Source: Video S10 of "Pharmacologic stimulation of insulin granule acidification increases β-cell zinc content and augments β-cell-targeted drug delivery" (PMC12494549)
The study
The authors look for compounds that change the zinc content of insulin-producing β-cells, ask which signalling pathways control that zinc, and test whether this affects delivery of a zinc-binding drug.

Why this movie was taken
It is one of a set comparing vehicle, GR-46611, cAMP, an Epac2 inhibitor (ESI-05) and a PKA inhibitor (H89). This one is 10 µM H89. Islets from Ins2-Cre; ROSA mT/mG mice were dispersed, plated in 384-well plates and left to attach for 24 h. Compound and the zinc dye TSQ were added together and live imaging on an Operetta CLS began immediately. Green: membrane EGFP, marking β-cells. Blue: TSQ, a membrane-permeable dye whose fluorescence turns on with zinc. Non-β-cells carry membrane tdTomato, but the legend lists no red channel for this movie. Single panel. Imaging covers about 4 h; the legend gives 50 frames, the file has 60, so the exact interval is unsure. No clock or scale bar is known.

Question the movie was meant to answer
Does the TSQ signal change over time in islet cells given a PKA inhibitor, and if so how, and in which cells?

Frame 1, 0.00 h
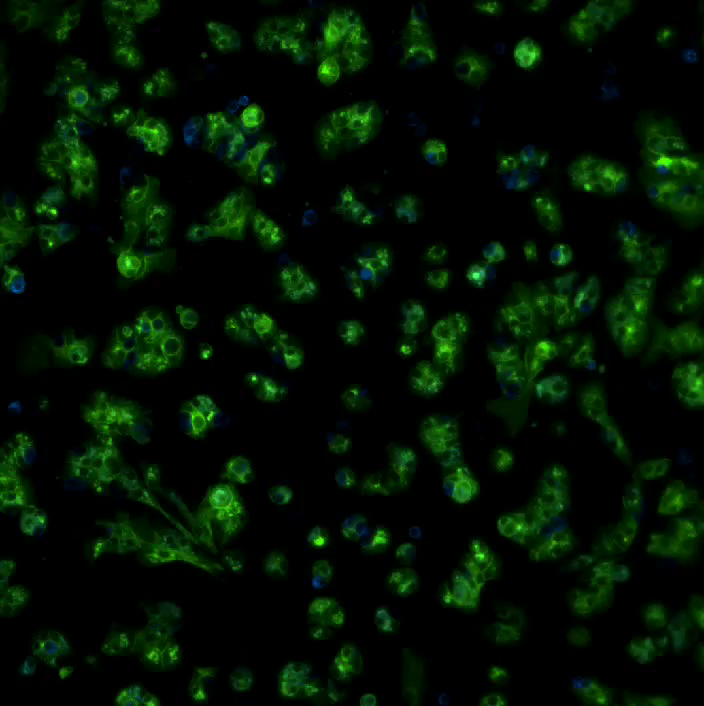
The β-cells here have been dispersed from mouse islets and have had a day to settle. Many have stayed in or rejoined small clusters, while others sit alone and rounded. Membrane EGFP, switched on by Ins2-Cre, outlines them and also marks bright internal patches, probably endosomal or Golgi membrane. A few EGFP-positive cells have spread into thin sheets or long processes, so they are well attached.

β-cells are known to be unusually zinc-rich because the transporter ZnT8 loads zinc into secretory granules, where it helps package insulin as hexamers. Exocytosis releases both together. cAMP promotes that secretion through two arms, PKA and Epac2. H89 should block the PKA arm, though it also inhibits other kinases, including AKT, RSK and ROCK [PMC6391403], so the experiment asks whether PKA activity helps set the zinc content.

At this moment TSQ has only just been added with the drug. Its signal is weak in both populations, with a modest cytoplasmic haze in some rounded β-cells. Scattered small cells with little or no EGFP catch the eye, but largely because no EGFP lies over their TSQ: the brightest TSQ cells are about evenly split between EGFP-poor and EGFP-positive. The EGFP-poor ones may be other endocrine cells, such as α-cells, which also express ZnT8 [PMC4571871], unrecombined β-cells or dying cells; tdTomato is not shown to help decide. This is a starting point: an early rise could simply be dye entry, so H89's effect can be judged only against vehicle.

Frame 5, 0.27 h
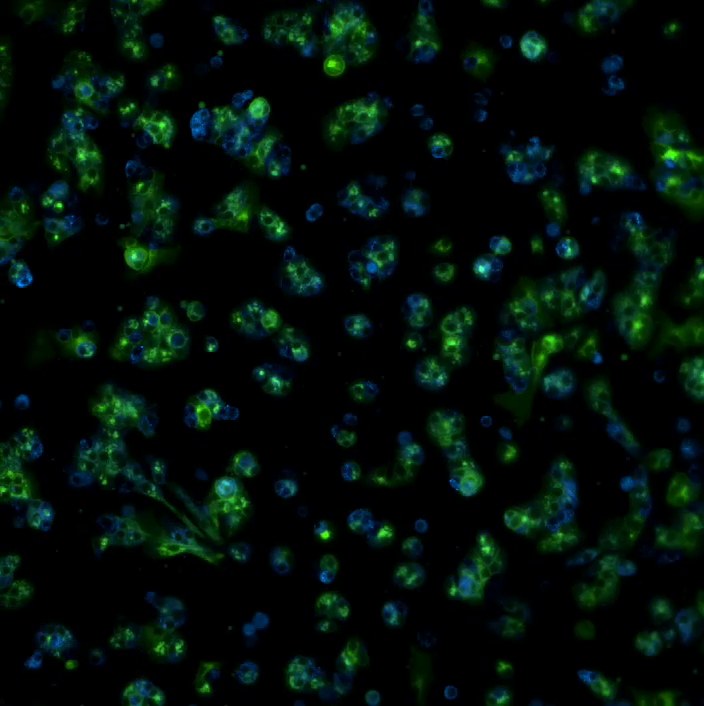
Zinc-bound TSQ is building up in almost every cell, as expected if the dye is still crossing membranes and finding zinc. The signal climbs steadily from frame to frame with no plateau, and EGFP-positive and EGFP-poor cells rise together. That breadth favours dye loading over a β-cell-specific response to H89, though vehicle is needed to separate them. TSQ is also known to bind zinc held on proteins [PMC10141224], so the haze need not be granule zinc alone.

EGFP-poor cells are the easiest to see, because no EGFP masks their TSQ, and more of them have become visible; β-cells carry about as much. Many EGFP-poor cells show grainy cytoplasmic TSQ around a dark nucleus, so an intact zinc-containing cytoplasm, perhaps with vesicles, now seems likelier for them than death; a few evenly filled round cells could still be dying. Rounded and clustered β-cells gain haze and fine puncta, probably granules or other acidic vesicles, while thinly spread β-cells gain little, perhaps because they are thin or granule-poor. The separate EGFP contribution falls by nearly half while the EGFP outlines sharpen, so settling focus or the two-marker overlay probably explains it better than loss of membrane EGFP; it exaggerates the apparent shift toward TSQ.

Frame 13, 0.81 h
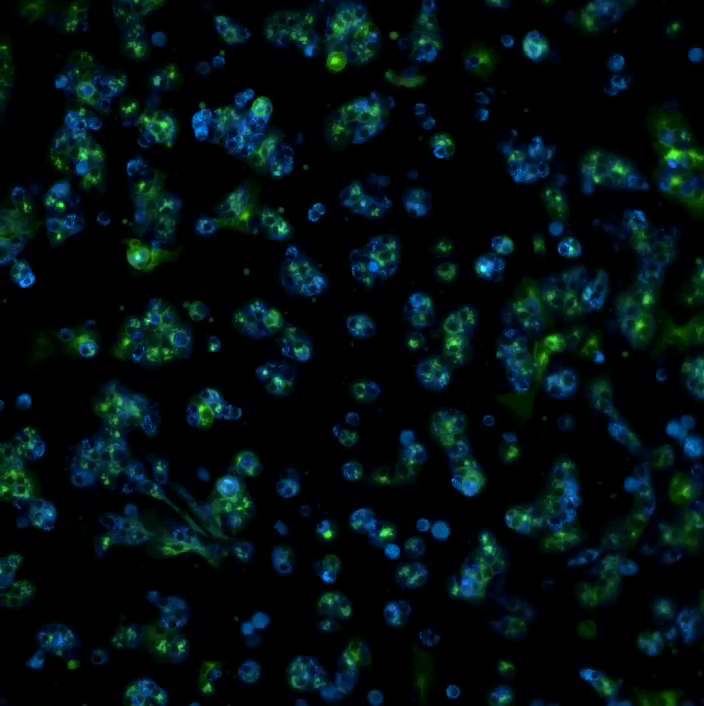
TSQ-bound zinc keeps rising gradually in both β-cells and EGFP-poor cells, with no plateau yet. Within clusters, the β-cells' cytoplasm fills around nuclei that stay dark, and the puncta stand out more sharply. This fits dye reaching zinc in vesicles and on cytoplasmic proteins. The most widely spread EGFP-positive sheets still gain almost nothing, so zinc-dye signal is not simply following cell membrane. Low granule content or thinness could explain that. A cellular zinc increase under H89 is possible, but continued dye loading accounts for the rise equally well without vehicle.

Several evenly TSQ-filled round cells, singly and in a small group, appear between 0.34 and 0.47 h where no cell was visible before. They probably drifted in or settled from the medium, so they should not be counted as attached cells gaining zinc. Their filled interiors suggest damaged cells, though defocus could hide a nucleus. Attached clusters largely keep their shape, with no widespread rounding or detachment.

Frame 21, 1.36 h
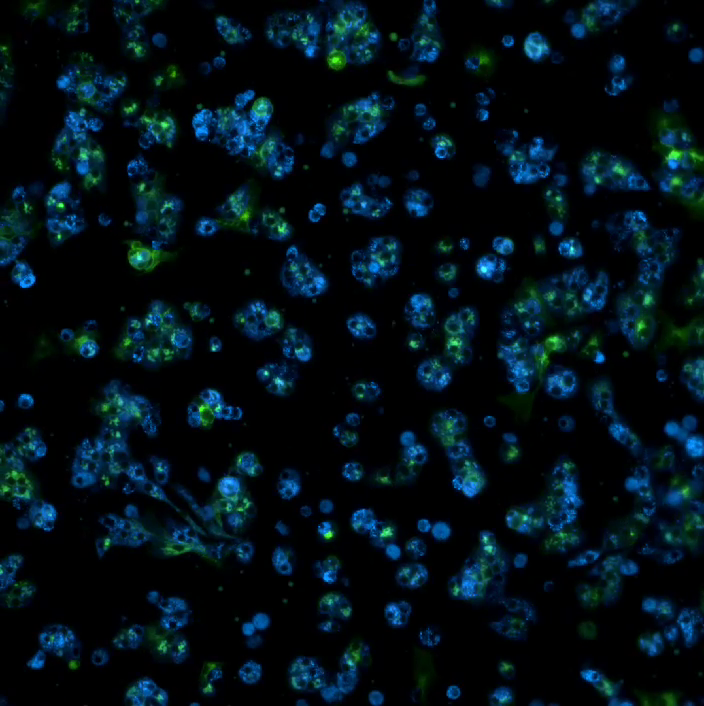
Zinc-bound TSQ keeps accumulating without a plateau, and the attached clusters now carry much of the gain: a typical cell has risen by a little over a third since 0.81 h. Their β-cells show dense, bright puncta in cytoplasm packed around nuclei that remain dark, so the dye is still reporting zinc in vesicles and on cytoplasmic proteins in cells that look intact. Insulin granules are the likeliest vesicular source, but TSQ alone cannot separate them from lysosomes.

One small pair of β-cells already runs the other way. The TSQ over its bright internal EGFP patch falls by about half over this interval while the EGFP stays. This is the first loss of zinc-bound dye from attached cells, and it is confined to that pair; leakage from a failing cell or export of dye or zinc could each cause it.

Evenly filled round cells gain much less, from almost nothing to about a sixth, as expected if leaky cells equilibrated with the dye early while intact cells still load slowly; a real zinc rise in the intact cells would look similar. An EGFP-poor spindle-shaped cell, probably stromal, also brightens around its dark nucleus, so the increase is not confined to β-cells. Spread EGFP-positive sheets remain nearly TSQ-free.

More filled round cells appear in gaps and beside clusters, probably settling there. Clusters hold their shape, so H89 causes no obvious widespread detachment so far.

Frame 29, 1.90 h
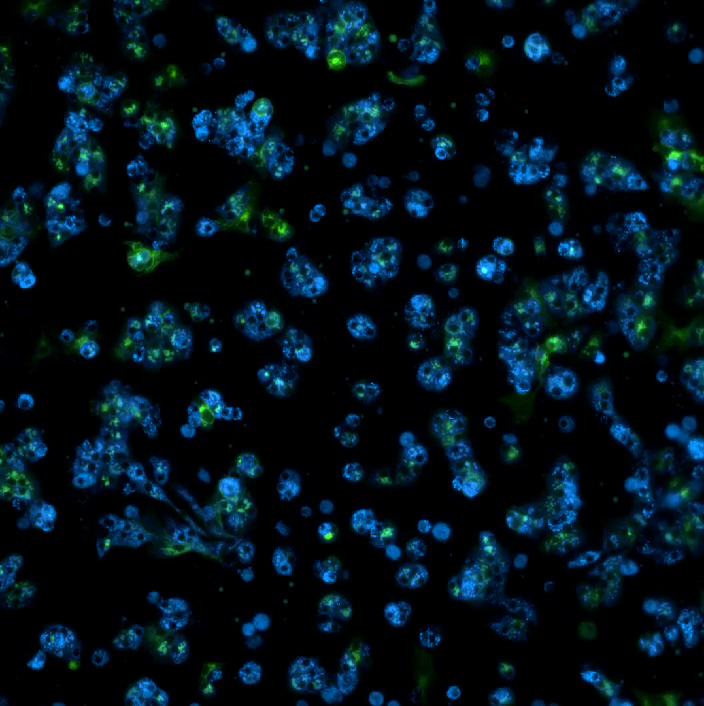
Zinc-bound TSQ still edges upward in most attached cells, but the gain is now modest, about 15% since 1.36 h. β-cell cytoplasm and puncta brighten slightly around dark nuclei in clusters that keep their shape. Dye loading may therefore be nearing equilibrium, although a slow zinc rise under H89 would look similar without vehicle.

One small group of EGFP-positive β-cells does the opposite. Its TSQ begins to fall at about 1.36 h, has halved by 1.56 h and is down to about a third by 1.90 h, while its EGFP membranes stay in place and stand out more strongly. Retained EGFP argues against detachment or simple defocus. Membrane rupture is a likely cause, since it would let zinc, granules or TSQ-bound proteins escape while membrane-anchored EGFP remained; massive exocytosis or export of the dye is also possible.

The group may not be failing alone. The nearest cells, one an EGFP-poor cell and one in an adjoining cluster, have stopped gaining and are already 10 to 20% dimmer, while an EGFP-poor cell on the group's other side and clusters farther away keep their signal. This is therefore a local loss that may be involving neighbours, not a general PKA-dependent zinc release.

Evenly filled round cells keep arriving, with one in a gap and another against a cluster by 1.56 h.

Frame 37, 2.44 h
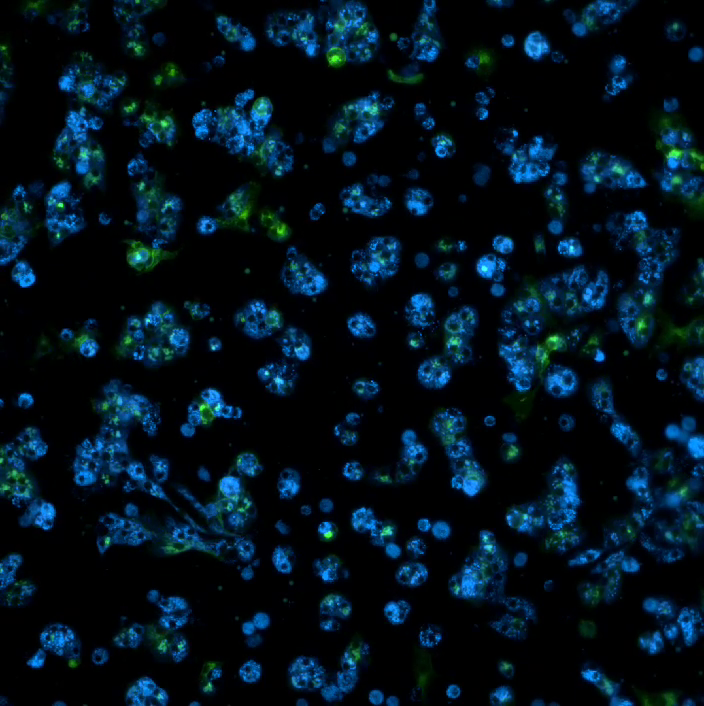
Zinc-bound TSQ is approaching steady state in most attached cells. Clustered β-cells and EGFP-poor cells outside one small area gain about 10% since 1.90 h, and they keep sharp puncta around dark nuclei, so vesicular and protein-bound zinc is being retained there. The rise has slowed in both cell types, which suits a permeable dye approaching equilibrium with accessible zinc. A small H89-driven increase could still be hidden in the residual climb, so only vehicle can show whether PKA inhibition shifts the final level.

Around the two β-cell groups that lost TSQ earlier, the loss now reaches more cells. About a third of the cells in that neighbourhood dim by more than 10%, β-cells, EGFP-poor cells and evenly filled round cells alike, and those nearest the first losers dim first. EGFP stays in the β-cells and some cells among them hold their TSQ, so neither uneven illumination nor defocus explains it well. Something local, perhaps leakage from failing cells, export of dye, or loss of available zinc or dye, is probably spreading slowly from cell to cell.

The spread EGFP-positive sheets remain almost TSQ-free after more than two hours, which makes slow dye entry a poor explanation; thinness or few zinc-rich granules fits better. One more evenly filled round cell appears beside a bright small cluster around 2.24 h and stays there, probably settling from the medium.

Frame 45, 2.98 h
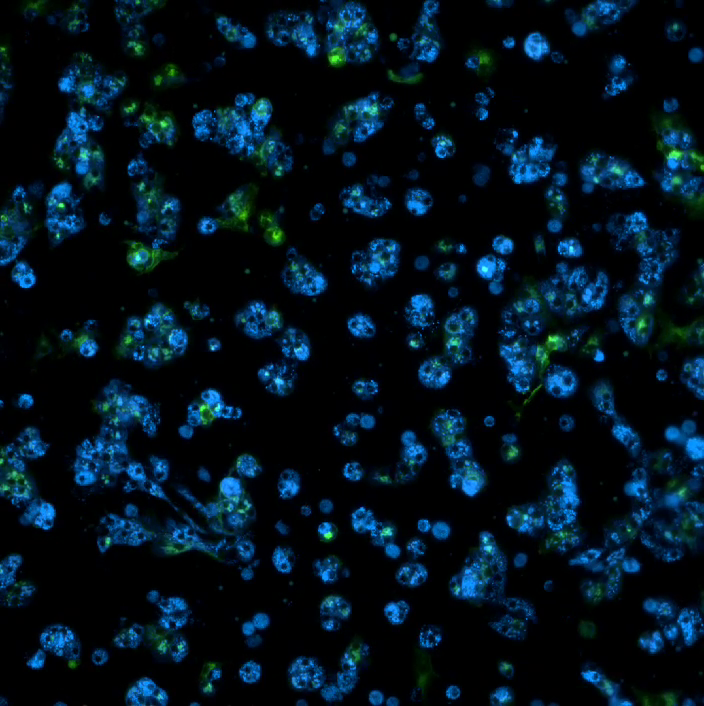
Zinc-bound TSQ is now nearly at plateau across most of the culture, up only about 5% since 2.44 h. Clustered β-cells and EGFP-poor cells keep their puncta and cytoplasmic signal around dark nuclei, so prolonged H89 causes no visible general zinc loss or late surge there. Whether it altered the plateau level still needs vehicle.

The local loss keeps spreading. Ten of about 25 cells in the affected neighbourhood dim by more than 10%, including cells about five cell diameters from the first β-cell group to fail, and no cell elsewhere does. Such slow, outward progress is hard to explain by one burst of a small diffusing molecule and suggests continuing local release or a relay between cells. In the original group, a β-cell has rounded up, as a dying or detaching cell would.

Elsewhere the clear change is mechanical. An EGFP-positive β-cell at the edge of a cluster pulls in its thin sheet: it narrows from about 2.5 h, has lost about 40% of its area by 2.71 h as a bright strand forms along one side, and ends as a slender process with a small remnant at its tip. Lost adhesion under membrane tension probably gathers the membrane, concentrating its EGFP; actomyosin contraction may help, although H89 also strongly inhibits ROCK2 in vitro [PMC6391403]. TSQ does not appear in the strand, which modestly favours a granule-poor protrusion over thinness alone. Neighbouring β-cells keep their shape and TSQ, so this may be ordinary protrusion turnover.

Another evenly filled round cell appears beside a small cluster by 2.71 h and stays, probably having settled.

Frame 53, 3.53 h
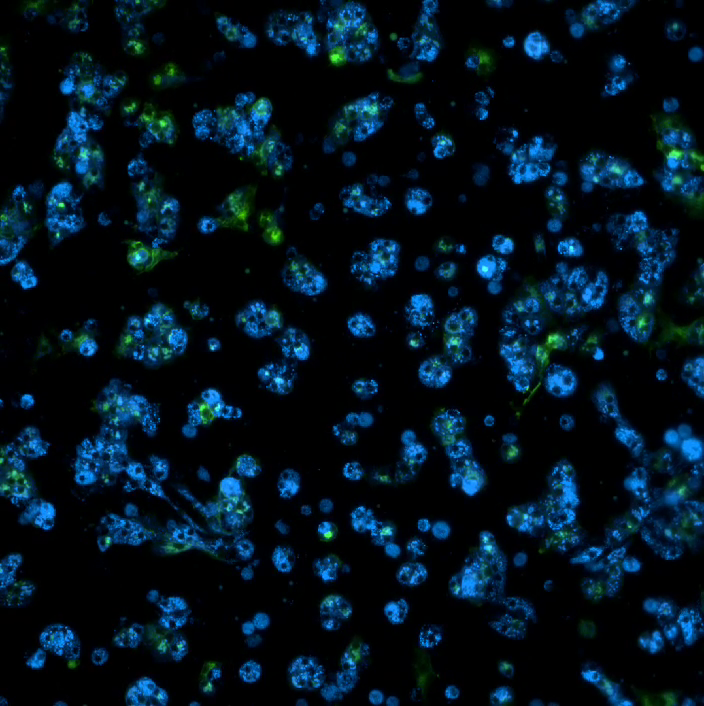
Zinc-bound TSQ holds its plateau in most clustered β-cells and EGFP-poor cells, changing only about 2% since 2.98 h. Puncta stay sharp and most nuclei stay dark, so these cells are retaining their vesicular and protein-bound zinc more than three hours into H89. This argues against a synchronous, culture-wide zinc release when PKA is inhibited. It does not show that H89 has no effect, because the plateau level, or a balance between zinc loss and resupply, can be judged only against vehicle.

The exception is the neighbourhood of the first failing β-cells, where 11 of about 25 cells dim by a further 10% or more. Their loss is gradual, over an hour or longer, and EGFP persists in the β-cells among them, so the membranes have not simply left the focal plane. Gradual dimming in cells still in place fits slow leakage or export of zinc or dye better than simultaneous rupture of all of them.

The β-cell that pulled in its sheet has largely stopped retracting. Its slender EGFP-positive process stays about as long, with its tip in place, probably held by a remaining adhesion. The process still lacks visible TSQ.

Elsewhere, an EGFP-poor elongated cell and cells in the crowded cluster beside it shift slightly while keeping their TSQ, which suggests slow remodelling or cell movement.

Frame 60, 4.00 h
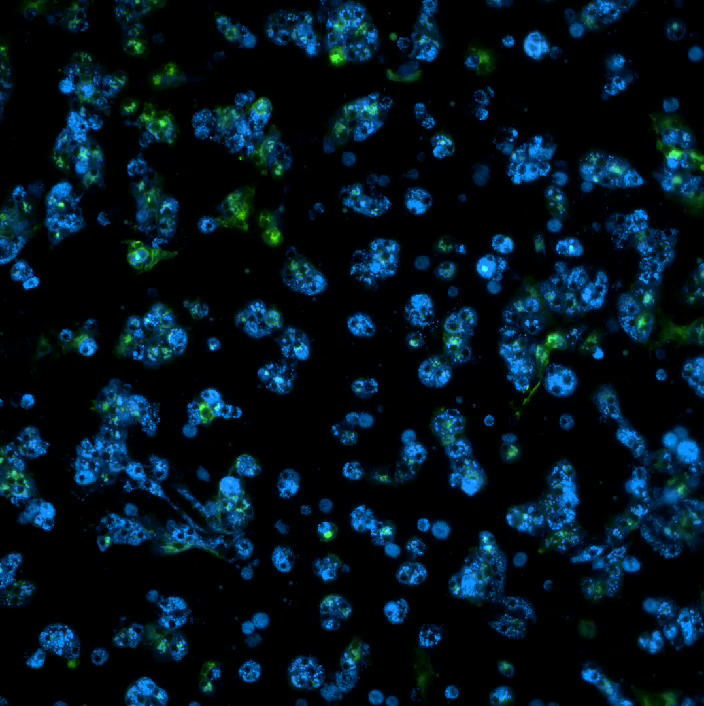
Zinc-bound TSQ remains at plateau to the end of the recording in most cells. Clustered β-cells and EGFP-poor cells keep sharp puncta and cytoplasmic signal around dark nuclei, so cells outside the affected neighbourhood hold their dye-accessible zinc through about four hours of H89. Inside it the decline continues: about half of the cells there now sit more than a fifth below their own peak, the first β-cell group at about a quarter of it, while EGFP persists in the β-cells.

Movement is slight and local. In one small TSQ-positive group, the cells separate into more distinct round bodies, and filled round cells on the crowded cluster shift a little, probably because they are loosely attached. The retracted β-cell's process stays anchored and almost free of TSQ, so its earlier collapse has not resumed.

Across most of the culture, TSQ rose quickly, slowed by about two hours and then held, in β-cells and EGFP-poor cells alike. Vehicle-treated cells in the companion recording follow nearly the same course, reaching half of their final signal at about 0.8 h and also holding to 4 h. Dye loading followed by equilibrium is therefore the simplest explanation, with no visible H89 effect on its pace. The spreading local loss is not explained by loading; vehicle lacks such a patch, but one patch in one well cannot be assigned to H89.

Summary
Β-cells concentrate zinc in insulin granules through ZnT8 and release it with insulin; PKA is one arm by which cAMP promotes that release. Here, dispersed β-cells marked by EGFP and EGFP-poor neighbours received H89 and TSQ together. TSQ was weak in both at 0 h, then climbed steeply, reaching about half of its final level by 0.81 h. It filled the cytoplasm and puncta around dark nuclei, consistent with vesicular and protein-bound zinc. The climb slowed by about 1.9 h, was nearly at plateau by 2.98 h and held to 4.00 h in most cells. Dye loading towards equilibrium explains this most simply. Spread EGFP-positive sheets stayed nearly TSQ-free. Against this, one neighbourhood lost TSQ: a β-cell pair dimmed between 0.81 and 1.36 h, a second β-cell group from about 1.36 h, and surrounding cells of both kinds followed in turn until 4.00 h, keeping EGFP where they had it. Evenly filled round cells arrived, mostly in the first 1.7 h and already bright, probably settling, and one β-cell retracted a sheet between about 2.5 and 2.98 h. Most attached clusters kept their shape and TSQ.

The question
Yes, TSQ signal changes under H89: it rises strongly (0.00 to 0.81 h), more slowly to about 2.4 h, then holds (2.98 to 4.00 h). The rise occurs in clustered and rounded β-cells and in EGFP-poor cells, but hardly in spread EGFP-positive sheets. About one cell in twenty, all in one neighbourhood, later loses more than 30% of its peak TSQ. The vehicle recording has nearly the same time course (half of the final signal at about 0.8 h, then a plateau), so H89 has no visible effect on the pace of loading or on general retention. The cAMP and ESI-05 recordings differ sharply: more than four cells in five lose over 30% of peak TSQ by the end. PKA inhibition therefore neither prevents TSQ accumulation nor causes that general loss. Whether it shifts the zinc level modestly is not answered, because dye was added with the drug, display scaling between recordings is unknown, each condition is a single recording, and H89 also inhibits other kinases [PMC6391403].

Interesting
First, the TSQ loss spreads. It starts at two β-cell sites and reaches cells farther away later, about five cell diameters over roughly 1.5 h from the second site, sparing some cells between. I am confident of the pattern and not of the cause: membrane failure, export of zinc or dye, or a local signal from dying cells. The cAMP and ESI-05 recordings show much broader loss, so the same process may be at work there. A membrane-impermeant death dye, an extracellular zinc sensor, re-addition of TSQ and patch counts in replicate vehicle and H89 wells would test it.

Second, spread EGFP-positive cells stay TSQ-poor for four hours, and the retracted process also lacks signal. They may have few granules, perhaps through dedifferentiation in culture, or simply be thin. I am confident of the pattern, not the cause. Insulin and ZnT8 staining with thickness-corrected TSQ, or elemental zinc mapping, would separate these.

Third, EGFP-poor cells take up TSQ as readily as β-cells. They may be α-cells, which also express ZnT8 [PMC4571871], unrecombined β-cells or, in some cases, damaged cells; since TSQ also reports protein-bound zinc, the signal need not mean granules. Identity is unknown. The tdTomato channel, glucagon and insulin staining, and a viability dye would help.

